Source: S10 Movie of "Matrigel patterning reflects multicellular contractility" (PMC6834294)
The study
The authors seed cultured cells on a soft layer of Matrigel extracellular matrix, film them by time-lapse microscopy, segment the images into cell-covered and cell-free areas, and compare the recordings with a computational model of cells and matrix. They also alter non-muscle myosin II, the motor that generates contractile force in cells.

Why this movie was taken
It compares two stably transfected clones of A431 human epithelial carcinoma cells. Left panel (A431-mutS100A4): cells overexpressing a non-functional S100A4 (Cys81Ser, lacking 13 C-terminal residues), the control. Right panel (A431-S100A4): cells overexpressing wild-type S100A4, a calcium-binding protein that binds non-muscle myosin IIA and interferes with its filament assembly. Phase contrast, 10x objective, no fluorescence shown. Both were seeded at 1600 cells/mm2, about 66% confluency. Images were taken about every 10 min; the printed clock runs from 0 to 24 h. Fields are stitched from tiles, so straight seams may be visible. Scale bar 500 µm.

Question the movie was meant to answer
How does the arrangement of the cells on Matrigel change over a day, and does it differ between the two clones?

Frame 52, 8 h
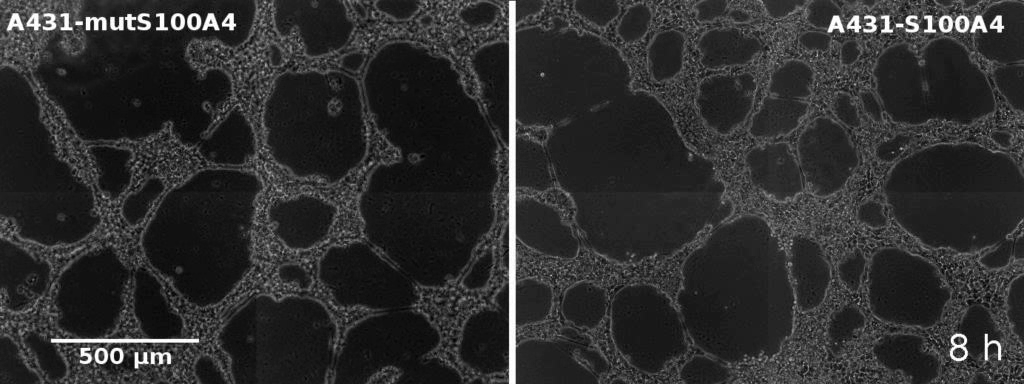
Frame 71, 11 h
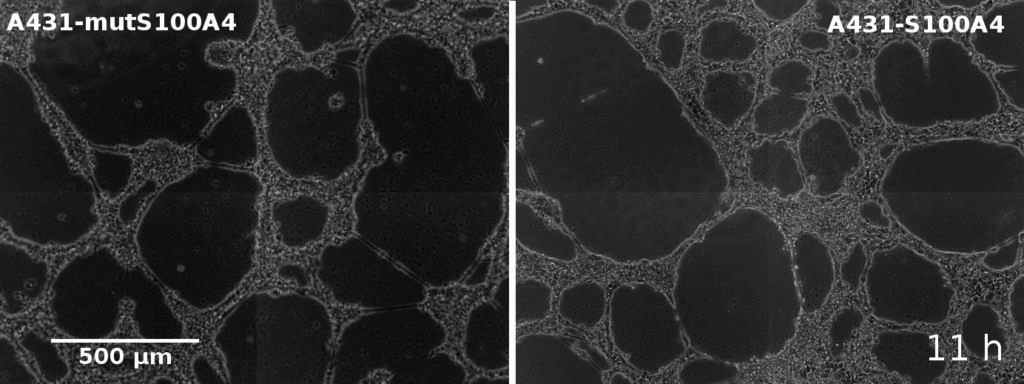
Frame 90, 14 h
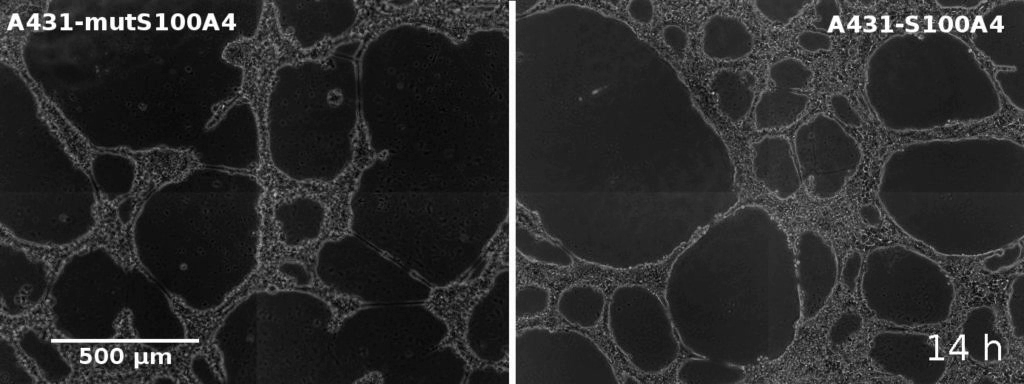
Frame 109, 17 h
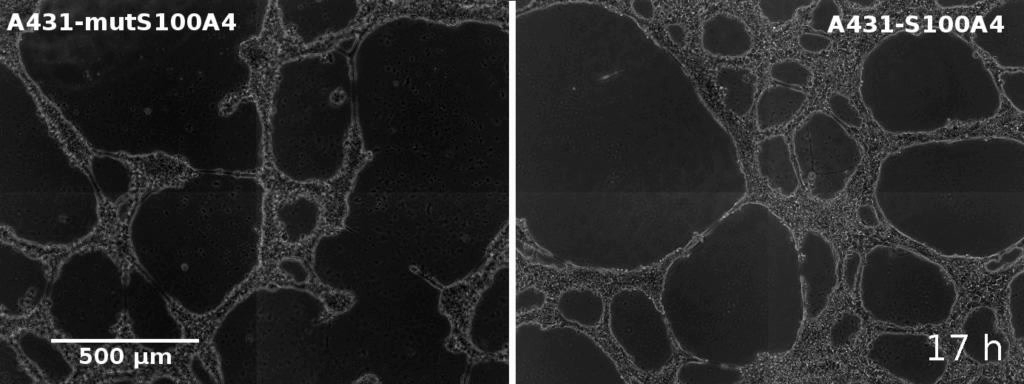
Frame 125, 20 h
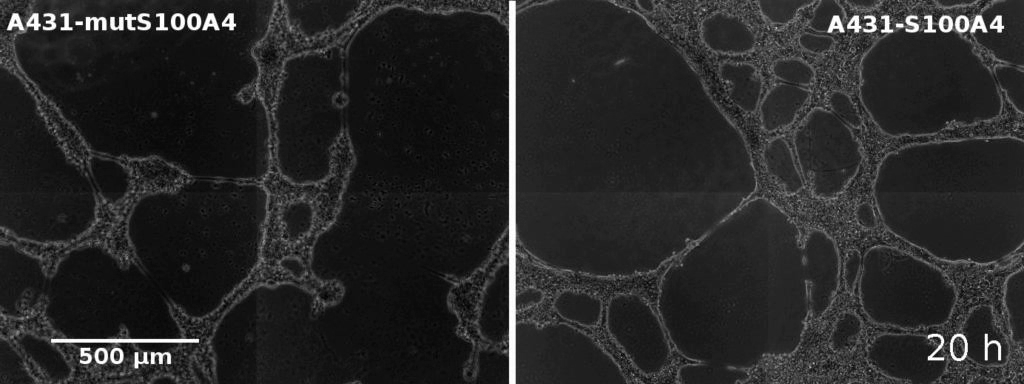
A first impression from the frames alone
The two clones track each other in coverage for about 8 h, then diverge. Seen: cells cover 45-47% of both fields at 8 h, 38% (control) and 43% (S100A4) at 11 h, and 19% and 31% at 24 h. The largest gaps are equal at 8 h. Established: calcium-loaded S100A4 disfavours myosin IIA filament assembly, so a simple loss of contractility might be expected to slow compaction from the start. Inference: early clustering may depend less on myosin IIA (cohesion, crawling, other myosin II isoforms), while late thinning and rupture need it. Alternatively, S100A4 may become active only later, for example as calcium changes in compacted cells. Topology could also explain it, if this control field simply held more weak links.

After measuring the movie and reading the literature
S100A4 and control cells separate before 8 hours
In one pair of fields, cells with active S100A4 end the day covering more of the gel than control cells, but the curves part gradually from about 3 hours rather than at 8, and the paper's own four-experiment graph already shows this clone keeping pace early and falling behind later while a second S100A4 clone is slow from the start.

What cannot be settled comes first. The movie has one field per clone, so the onset of divergence cannot be tested with replicates. Bootstrap intervals on the coverage difference include zero throughout, and two untreated fields in S9 differ by 7 points at 2 h yet agree at 21 h.

Within this one pair, the late difference is visible. At 24 h control cells cover about 18-25% of the field and S100A4 cells 31-37% in 4 of 5 segmentations. The fifth, most permissive threshold loses the gap, probably by counting noise. Equality until 8 h is not seen: in 5 of 5 segmentations the S100A4 field is already 3-6 points higher at 8 h. Curves coincide for about 2 h, differ by about 3 points at 3 h, 4-5 at 4-8 h and 11 at 24 h. A gradual drift fits at least as well as a break at 8 h.

Mergers differ late. From 2 to 8 h the fields lose similar numbers of holes by merging; from 8 to 24 h the control loses 11-12 and the S100A4 field 4-6 across three segmentations. Against a simple early weakness, non-merging holes from 2 to 5 h grew no slower with S100A4. That strands break less often under weaker tension is an inference.

The paper already plots the phenomenon. In Fig 11C, mean gap size over four experiments shows the filmed S100A4 clone overlapping its control until about 8 h and then flattening, while the second S100A4 clone lags from the first hours. Late onset therefore holds for 1 of 2 clones and is not a general feature of S100A4. At 15 h both clones have smaller gaps (S5 Fig). In Fig 8, the low dose of each of two inhibitors also separates late and higher doses earlier. Partial, constant loss of myosin II activity is enough to explain late divergence; neither an isoform-specific late step nor delayed calcium activation is required, though neither was directly tested. S100A4 changes A431 cell shape 90 min after plating elsewhere (PMC3343272), which speaks against late activation.

What remains is small. Clone 2 seems to stall at a smaller gap size instead of replaying the control course slowly, as the simulations' time scaling would suggest. I read those values by eye, made no collapse fit, and clone 3 disagrees. The finding is in the source paper; the proposed mechanisms are not supported.

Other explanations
1. Two-phase requirement (early clustering independent of IIA, late rupture dependent on it), about 10%. Needs timed inhibition or IIA-specific loss; neither exists here. For: clone 2 in Fig 11C; late-only merger difference; early hole growth not slower. Against: clone 3, also wild-type S100A4, is slow from the first hours (about 6 vs 18 thousand µm2 at 5 h, by eye); low doses of general inhibitors give the same late pattern.
2. Delayed S100A4 activation, about 3%. Needs a calcium or filament reporter; none here. Against: clone 3 is early; wild-type S100A4 alters A431 cell shape 90 min after plating (PMC3343272).
3. Sampling or topology of this field pair as the whole explanation, about 12%. For: intervals include zero; control-to-control difference of 7 points. Against: late difference in mean hole size repeats in n=4 experiments with two S100A4 clones. It probably shapes the apparent onset.
4. Segmentation or focus artefact as source of the late gap: unlikely; 4 of 5 segmentations and frame 151 by eye.
5. Unequal seeding: not supported by spot counts; Otsu coverage did start 4.5 points apart.

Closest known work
PMC6834294 (source, opened) is nearest: same clones and movie, late divergence plotted in Fig 11C as mean hole size rather than coverage, without comment. What is left as new is only the gradual coverage drift and the late merger counts in one field pair.
PMC3343272 (opened, passages): wild-type S100A4 in A431 reduces stress fibres and changes shape 90 min after plating; single cells, no gel network.
PMC10008632 (opened, passages): smooth muscle sheets open holes by contractility; graded delay with blebbistatin; other cells, no S100A4.
PMC8991692 (opened, passages): S100A4 and myosin IIA in glioblastoma migration.
PMC3025356, PMC3924328 (search result only): S100A4-myosin IIA binding and structure.

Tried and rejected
A sharp break at 8 h (no better than a drift or earlier break); different magnification; grossly different seeding; a segmentation-only late gap (4 of 5 segmentations keep it); faster edge retreat in control holes (non-merging holes grow equally little from 5 to 14 h, n=9 and 3 control vs 15 and 11 S100A4); an equal early phase under blebbistatin in S9 (absent). Searches found no separate report on the timing of S100A4 effects in gel networks. An earlier count of 9 vs 3 late mergers (one mask) was repeated on three masks and two time steps; its direction held.

